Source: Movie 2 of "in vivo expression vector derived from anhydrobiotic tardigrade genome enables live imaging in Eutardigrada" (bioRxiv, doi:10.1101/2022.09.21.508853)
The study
The authors build plasmids carrying tardigrade promoters, put them into living tardigrades by microinjection followed by electroporation, and use them to express fluorescent proteins and sensors. Tardigrades of the species studied can survive almost complete drying (anhydrobiosis).

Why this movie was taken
To follow a calcium sensor in a whole living animal through drying and re-wetting. One tardigrade expressing GCaMP6s (calcium sensor, brighter when calcium rises) is dehydrated and then rehydrated; water is added at 00:02 of movie playback. The species is not stated for this movie; it is probably Ramazzottius varieornatus, with the sensor driven by its actin promoter. Single panel, fluorescence over a dark-bodied transmitted-light image. Green is presumably GCaMP6s; magenta is probably co-expressed mCherry (a calcium-independent reference), as in Movie 1, but the caption does not say so. GCaMP imaging used a confocal microscope. Playback is 16x real speed; frame interval and scale are not given. The circular outline in the first frame is not explained.

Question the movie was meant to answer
Does the calcium sensor signal change while a tardigrade is dehydrated and rehydrated, and if so when and where?

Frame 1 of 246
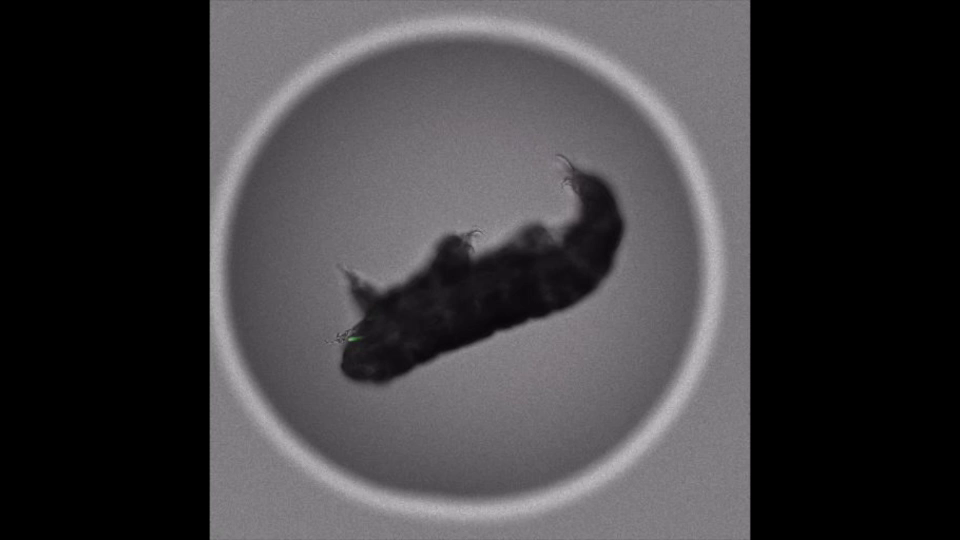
A tardigrade is a miniature animal with four pairs of clawed legs. Its muscles are single cells strung between cuticle attachment points and work against a fluid-filled body cavity, in which storage cells float. In other work, drying tardigrades withdraw their legs and contract lengthwise into a compact tun, with metabolism almost stopped; rewetting reverses this. GCaMP6s brightens when cytosolic calcium rises, so it can report muscle activation, stress signalling or loss of the ion gradients that pumps maintain. The experiment asks whether such changes accompany water loss and return. Only cells that took up plasmid can answer, because delivery by injection and electroporation gives mosaic expression.

The animal is still hydrated and has not formed a tun: its trunk is long and full, its legs and claws are extended, and its hind end curls ventrally. The surrounding ring is probably the edge of a shrinking water drop. GCaMP signal is clear only in a short, elongated spot at the head end, beside the foremost claws, perhaps part of a muscle cell if the actin promoter drives it. Elsewhere, cells may lack sensor or hold low calcium. One frame cannot separate resting brightness from a calcium rise, and the probable mCherry reference is too faint here to help.

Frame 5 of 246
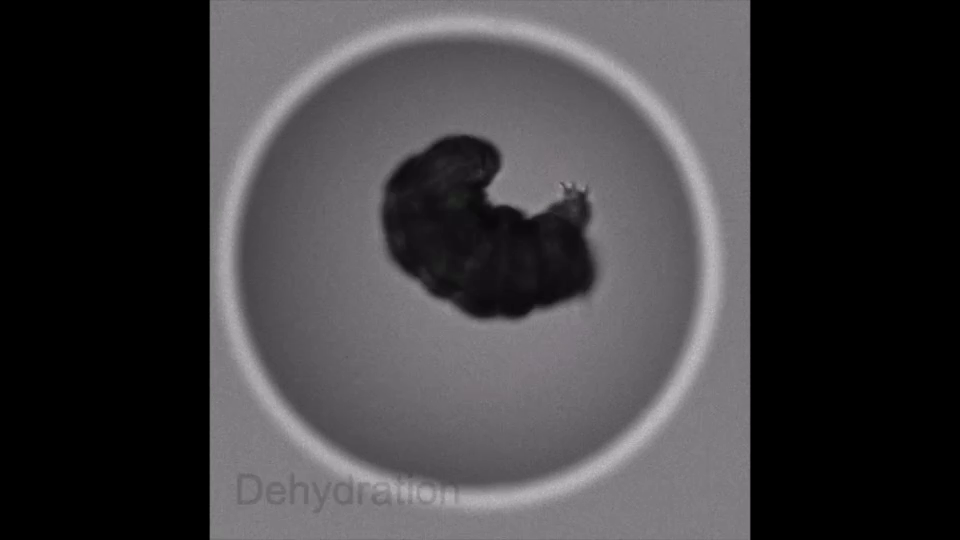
The tardigrade is still hydrated enough to use its muscles. Between successive frames it rolls over, straightens and bends, and it ends strongly flexed, with its head folded toward its belly. Its longitudinal muscles are probably shortening on the ventral side against body-cavity fluid. The trunk now looks shorter and more creased, but the hind claws remain extended, so this is not yet a tun. It could be an early contraction or just another bend. The surrounding ring narrows slightly, which fits an evaporating drop.

GCaMP signal appears faintly in a mid-body leg, nearly disappears, shines strongly in a short strip inside a bulging front-half leg, then almost vanishes. A leg muscle calcium pulse could do this, but so could rolling the cell through the confocal plane or behind the opaque body. Without a visible reference signal, no calcium rise is established. The spot I placed at the head may instead lie in a leg, though I cannot confirm it is the same cell.

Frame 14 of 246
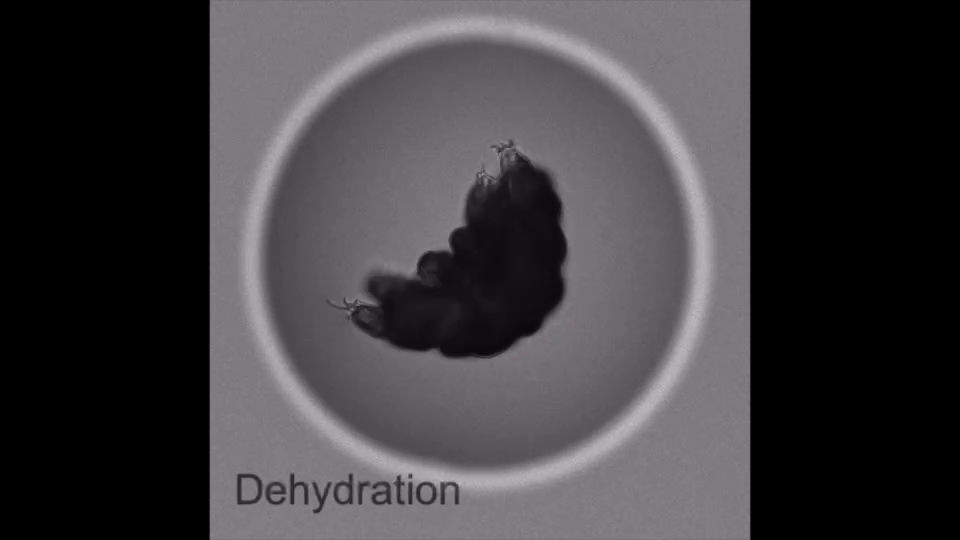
The tardigrade is still actively bending and has not begun a lasting contraction. It curls tightly with its legs crowded against its belly, opens out, curls again and now lies in a looser arc, with clawed legs reaching out at both ends. Its muscles can therefore still shorten and relax, so the strong flexion I flagged earlier as a possible early contraction was just another bend. The surrounding ring narrows a little further, consistent with evaporation, but the trunk remains bulky.

GCaMP signal starts as a streak and small spots near the leg bases, flares in one compact spot while the animal is tightly curled, vanishes, then flares again as a strip along an extended clawed leg near the head when the body opens out. Only weak patches near the head and legs follow before it is lost. The strip resembles the one I saw earlier in a front-half leg, so the same leg muscle may carry the sensor. Leg muscle activation is possible, but strong flares occur in both a curl and an extension, while similar curls leave the signal weak. Each strong flare lasts about one frame and comes with a new body orientation, so focus and shading by the opaque trunk could explain it. No sustained or body-wide calcium rise accompanies water loss so far.

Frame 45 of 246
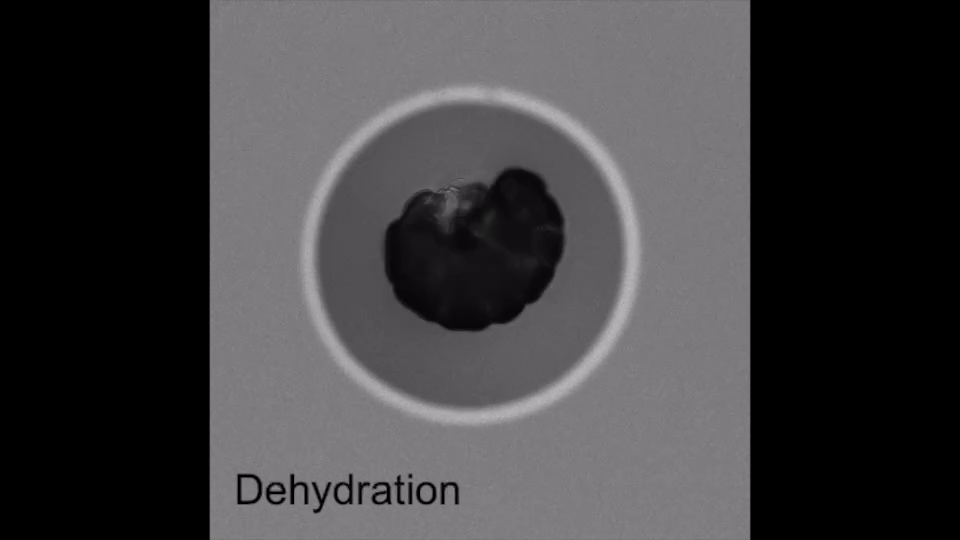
The tardigrade is losing its surrounding water but still has working muscles. It curls, reopens, rolls to show different faces of its trunk and then curls tightly, with some claws folded in against the belly. The ring has narrowed steadily to about three-quarters of its earlier diameter, which strengthens the reading of an evaporating drop. If so, dissolved salts are becoming concentrated, probably drawing water from the animal osmotically before the film dries. The body is compact now, but it looked nearly as compact in an earlier curl that then opened out, so this is not yet evidence of a tun.

GCaMP is faint or absent most of the time, with weak patches along the ventral trunk, but a compact spot at a leg base lights up clearly several times, almost always for a single frame. Each flare comes when the animal has turned a leg base to the clear edge of its ventral side, and it is lost at the next turn. A leg muscle firing could do this, yet turning a steadily labelled cell out from behind the opaque trunk explains the match with position at least as well. Falling water has so far brought no sustained calcium rise in the cells visible here.

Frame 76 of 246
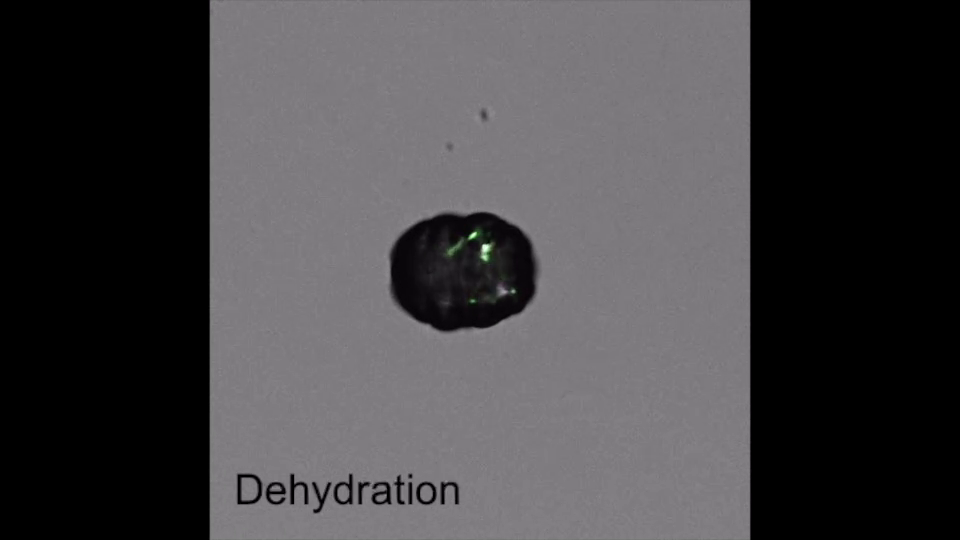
The tardigrade loses its last free water and contracts into a compact, tun-like body. The ring closes onto the animal, hugs its outline and disappears, confirming it was the water's edge. The animal still bends and extends its clawed legs early on. As the film tightens, the legs are lost from view, and the body then shortens fastest as the film vanishes. Its outline loses about half its area before shrinkage slows, leaving a scalloped oval. In another tardigrade, animals with blocked muscles collapse and do not revive (PMC3877342), so muscle contraction probably contributes here along with water loss and the pull of the film's surface.

GCaMP first flares briefly at two leg bases and then stays weak. With a thin film still present, several spots and strands brighten together within one frame, mostly toward the end that was leading as the probable head, and stay bright after the film goes. This is the first sustained signal from many places, and raised calcium from muscle activation or failing pumps could cause it. But its peaks are no brighter than the earlier leg flares, so more cells seen for longer is what is new. Specks beside the animal sharpen over the same moment and the probable mCherry signal first appears then, so focus or the light path changed too. Shrinkage also concentrates the sensor, so calcium cannot be separated here.

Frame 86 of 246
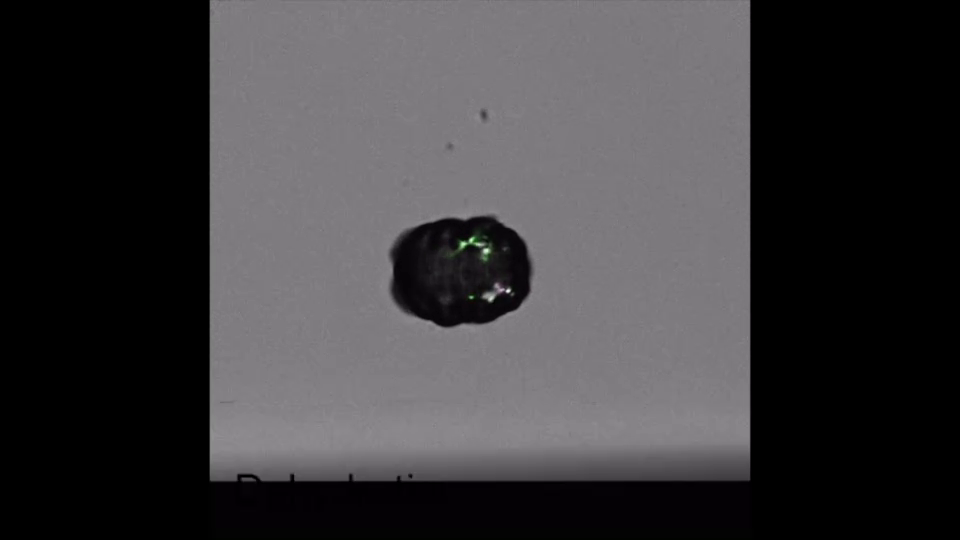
The tun keeps losing water slowly and stays contracted. Its outline shrinks by about 5% in length and 7% in width, smoothly and without any limb movement or bending. One end caves in slightly and blurs at its edge, as expected if the cuticle is collapsing over a shrinking interior. With no visible muscle action, passive drying probably explains this stage better than active contraction.

GCaMP persists in the same cells, so the increase I noted earlier outlasts movement, although the total signal slips by about a fifth. A lasting calcium rise would hold it up, but so would concentrated sensor in cells that no longer move. The strand on one flank buckles gradually and draws closer to the neighbouring spot, probably as tissue folds. On the opposite flank, the patch grows in GCaMP and probable mCherry together, which favours sensor concentration or a focus shift there over calcium. The first flank stays mainly GCaMP, so raised calcium remains possible.

In the last frame part of the field darkens, perhaps from water being added or an interrupted scan. The tun has not swollen, so rehydration is not yet visible.

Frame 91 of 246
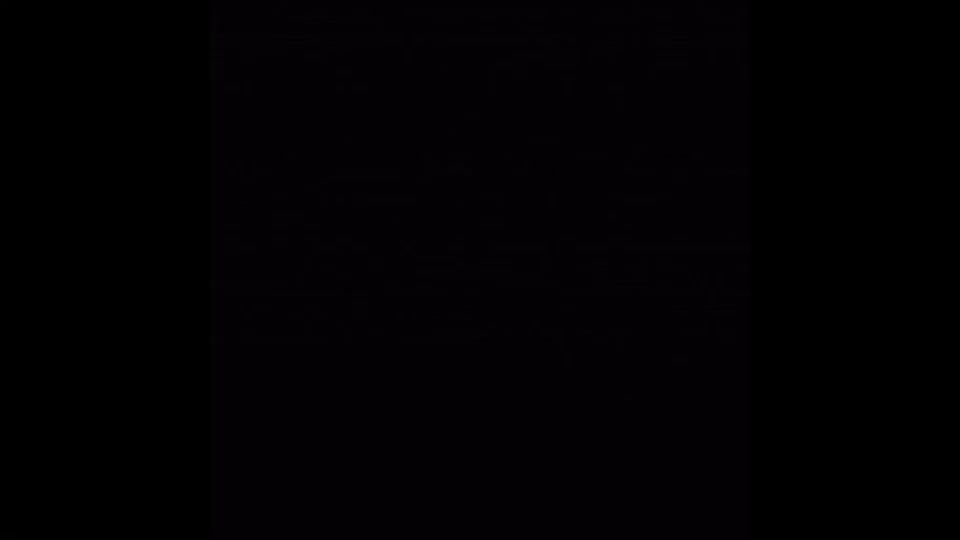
The tardigrade's state cannot be read here: the tun's outline, the transmitted light and both fluorescent signals disappear together. A fall in calcium would dim only GCaMP, so this blackout is a loss of illumination or detection and says nothing about the cells. The darkening I noted at the end of the last interval was probably the start of this interruption, with light lost partway through a scan, rather than water reaching the animal.

The pause may be when water was added, but no water or swelling is visible. If so, the first contact with water, and any brief calcium response to it, could go unrecorded. The last reliable state is therefore a still, contracted tun with bright GCaMP on one flank and GCaMP plus probable mCherry on the other. When the image returns, any brightness difference must also be checked against changes in focus, position and imaging settings.

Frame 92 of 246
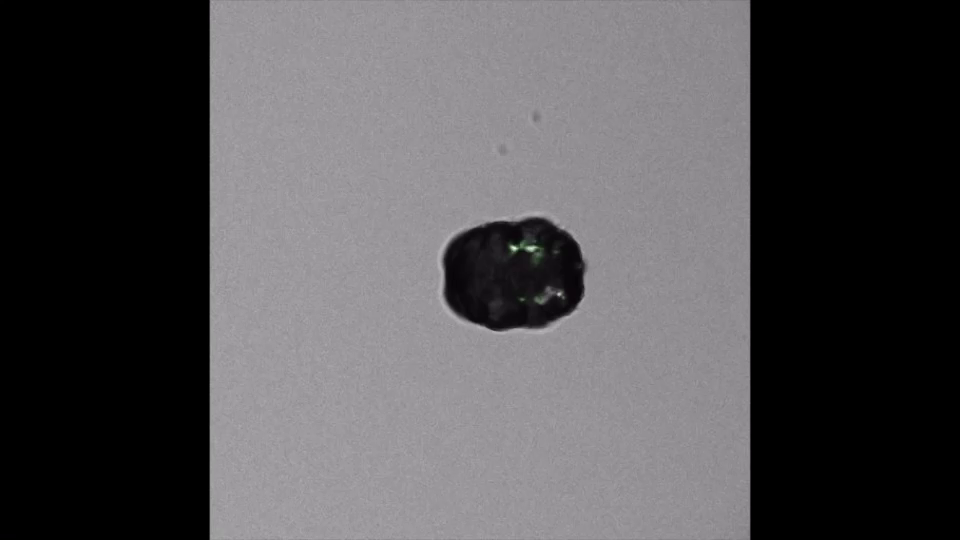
The tardigrade is still a contracted tun when the image returns, with its legs tucked in and its outline scalloped, and it shows no clear swelling or movement. If water went on during the blackout, it has not yet refilled the body cavity or restarted the muscles. In other work, tuns of the probable species kept dry for a week begin to move about 5 minutes after wetting (PMC11156355), because water must enter and cells must probably restore their volume and ion gradients. No water edge is visible, but the drop could now extend beyond the field, so I cannot tell whether the animal is wet.

GCaMP remains in a strand on one flank and smaller spots on the other, where the pale patch probably mixes GCaMP with mCherry. The same cells still carry the same arrangement, so the blackout did not destroy the sensor or rearrange the tissue. The signal is weaker than before, but the field is about a fifth brighter and the specks are less sharp, so imaging conditions or the medium around the animal changed and a calcium fall cannot be inferred. A brief response at first contact could have been missed.

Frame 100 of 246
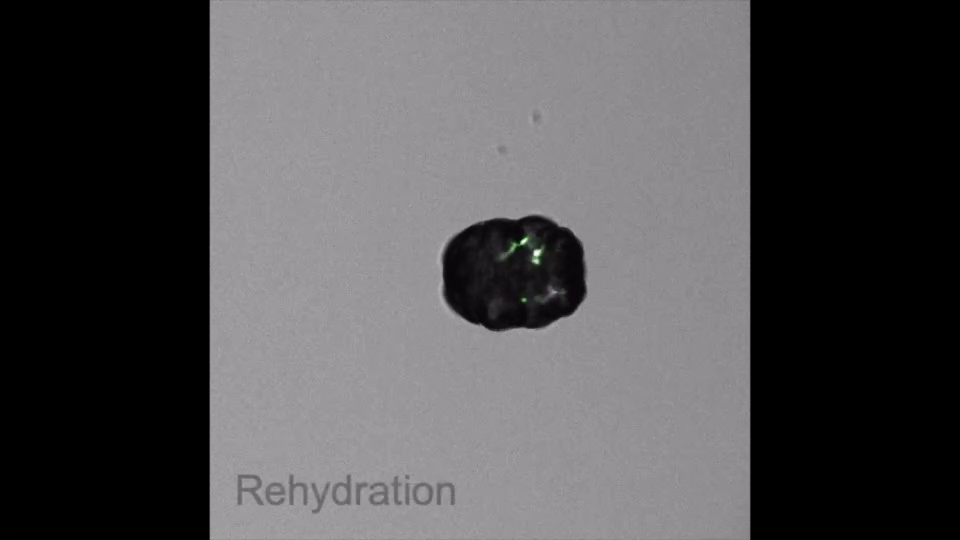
The tun is entering rehydration, as the authors' on-screen label now states, but its muscles have not visibly restarted. The label fits water having been added around the blackout, though it does not time first contact. The animal widens by only about 2%, and the end nearest the labelled cells becomes smoother and fuller. This could be the first water refilling creased cuticle and tissue, but it is close to what a small focus change could produce. The legs stay tucked in.

The GCaMP-bearing strand begins to arch slowly, then abruptly resolves into a straighter, bent strand with a compact bright spot beside it. This is nearly the arrangement it had before it buckled late in drying, so the tissue probably springs back along the same folds as water softens it. On the opposite flank, one GCaMP spot sharpens while the pale mixed patch thins and dims. Re-extension probably moves the cells into view, and water reduces scattering, so both could sharpen the signal. Before that step, brightness in the strand does not rise. A local calcium rise remains possible in the bright spot, but these unequal changes do not support a body-wide rise.

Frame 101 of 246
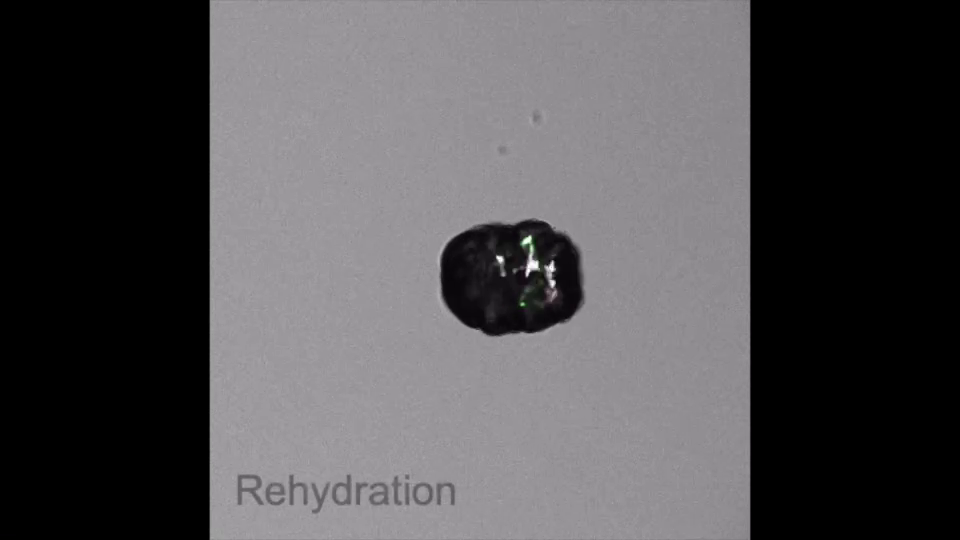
The tun abruptly shifts or rolls a little without swelling: its outline moves sideways toward one flank, while its length and width stay within about 1-2%. Nearby specks keep their place and sharpness, so the body itself probably moved rather than the stage or focus. Water may have loosened or pushed it, or its folds may be refilling unevenly. No leg emerges, so muscle action is not evident.

The GCaMP strand loses its arm toward mid-body and now runs across the body, while the small GCaMP spot on the opposite flank persists. New, nearly white patches appear between the flanks and near the adjacent end. Calcium alone should not raise the reference, so these patches more likely show GCaMP with mCherry in newly exposed cells, or transmitted light passing through thinner or wetter tissue. That second possibility also weakens my earlier assignment of the pale patch to mCherry. A calcium rise may be hidden here, but is not established.

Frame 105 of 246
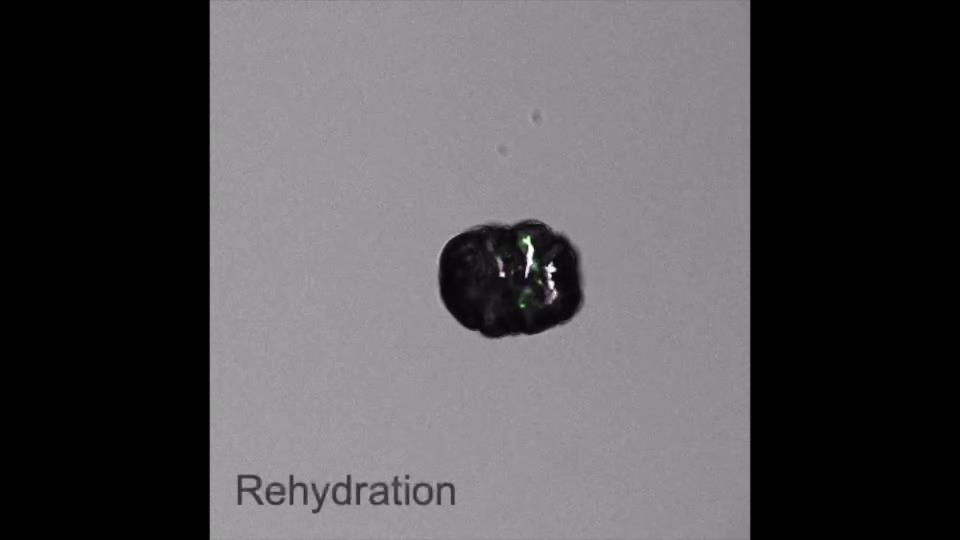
The tun is probably taking up water slowly, but its muscles still show no sign of restarting. The sudden shift I described earlier does not continue. The body instead creeps outward by only about 1% in length and width, mainly at the end away from the labelled cells and along one flank. That is near the limit of what I can measure, but it builds gradually. The notch between two body lobes also looks clearer and faint folds appear inside, as if wetter tissue is becoming more transparent or moving into focus. No leg emerges.

The small GCaMP spot stays in place with similar brightness, so that cell shows no calcium pulse. The near-white strand loses its side extension and narrows, while the mid-body patch thins and its tip takes on a reference tint. Fading transmitted light could uncover mCherry there, or GCaMP could be falling. Neighbouring patches change differently, favouring local unfolding and optical clearing over a shared calcium response.

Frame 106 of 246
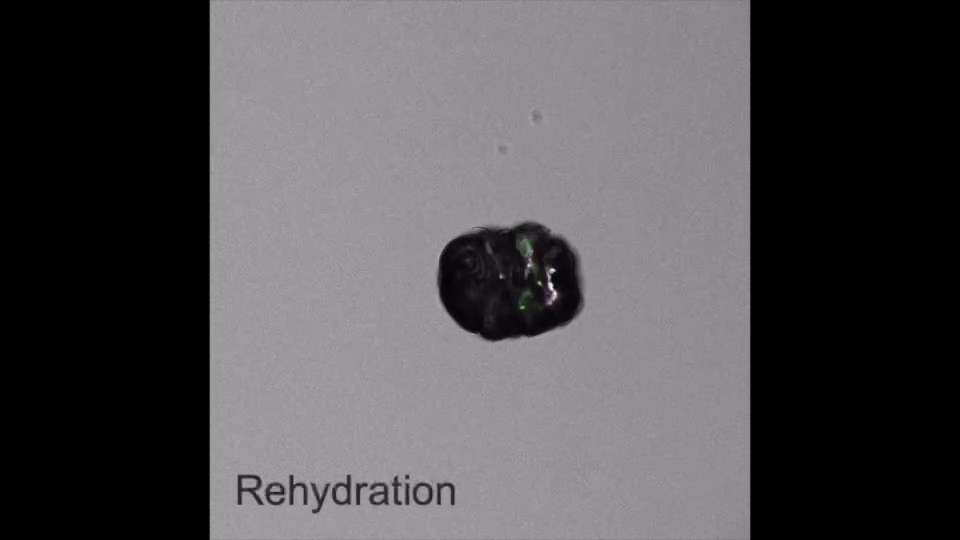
The tun probably makes a second small, abrupt roll, so rehydration is moving it in steps as well as by slow creep. Its outline shifts by about 2-3% of body width toward the flank with the small GCaMP spot, while nearby specks stay still and its overall size barely changes. Water loosening the tun or refilling its folds unevenly could do this. Fine lines at the opposite edge and curved folds at the unlabelled end stand out more, probably as creased cuticle turns into view. No leg clearly emerges, so muscle restart is not shown.

The near-white strand collapses into a thin remnant, leaving a translucent area with diffuse GCaMP beside it, and the mid-body patch shrinks to a dot. A calcium fall would not remove mCherry or transmitted light, so loss of the near-white signal better fits tissue turning or closing a light path. The small GCaMP spot and the end patch persist, giving no sign of a shared calcium change.

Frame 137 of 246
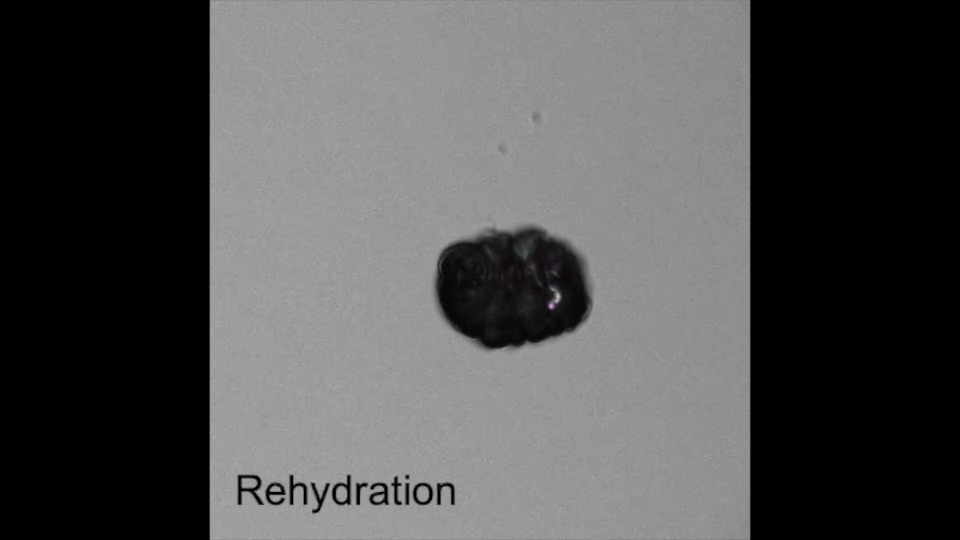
The tun is now swelling measurably, as expected if water is crossing the cuticle and refilling the body cavity. It gains roughly 7% in length and 3% in width, gradually, mainly toward the labelled end and the flank with the small GCaMP spot. Its margin becomes more lobed as tissue bulges between folds. A fine filament projects from the opposite flank, possibly a claw or loose cuticle, but no leg extends, so muscle restart is still not evident.

GCaMP is lost from the small flank spot early in this swelling. It dims a little over several frames, then turns from a compact spot into a diffuse patch within one frame, as the body makes a small step; the remaining faint tint later disappears with a refresh of the compressed video, so its timing means nothing. The translucent area keeps only a faint signal. Calcium may be falling, perhaps as pumps restart, but an abrupt blur together with movement fits a cell leaving focus better, and the labelled end blurs while nearby specks stay sharp. The near-white end patch shrinks too and becomes richer in GCaMP beside a persisting probable mCherry tip, so neighbouring cells do not fall together. No shared rehydration calcium rise is visible.

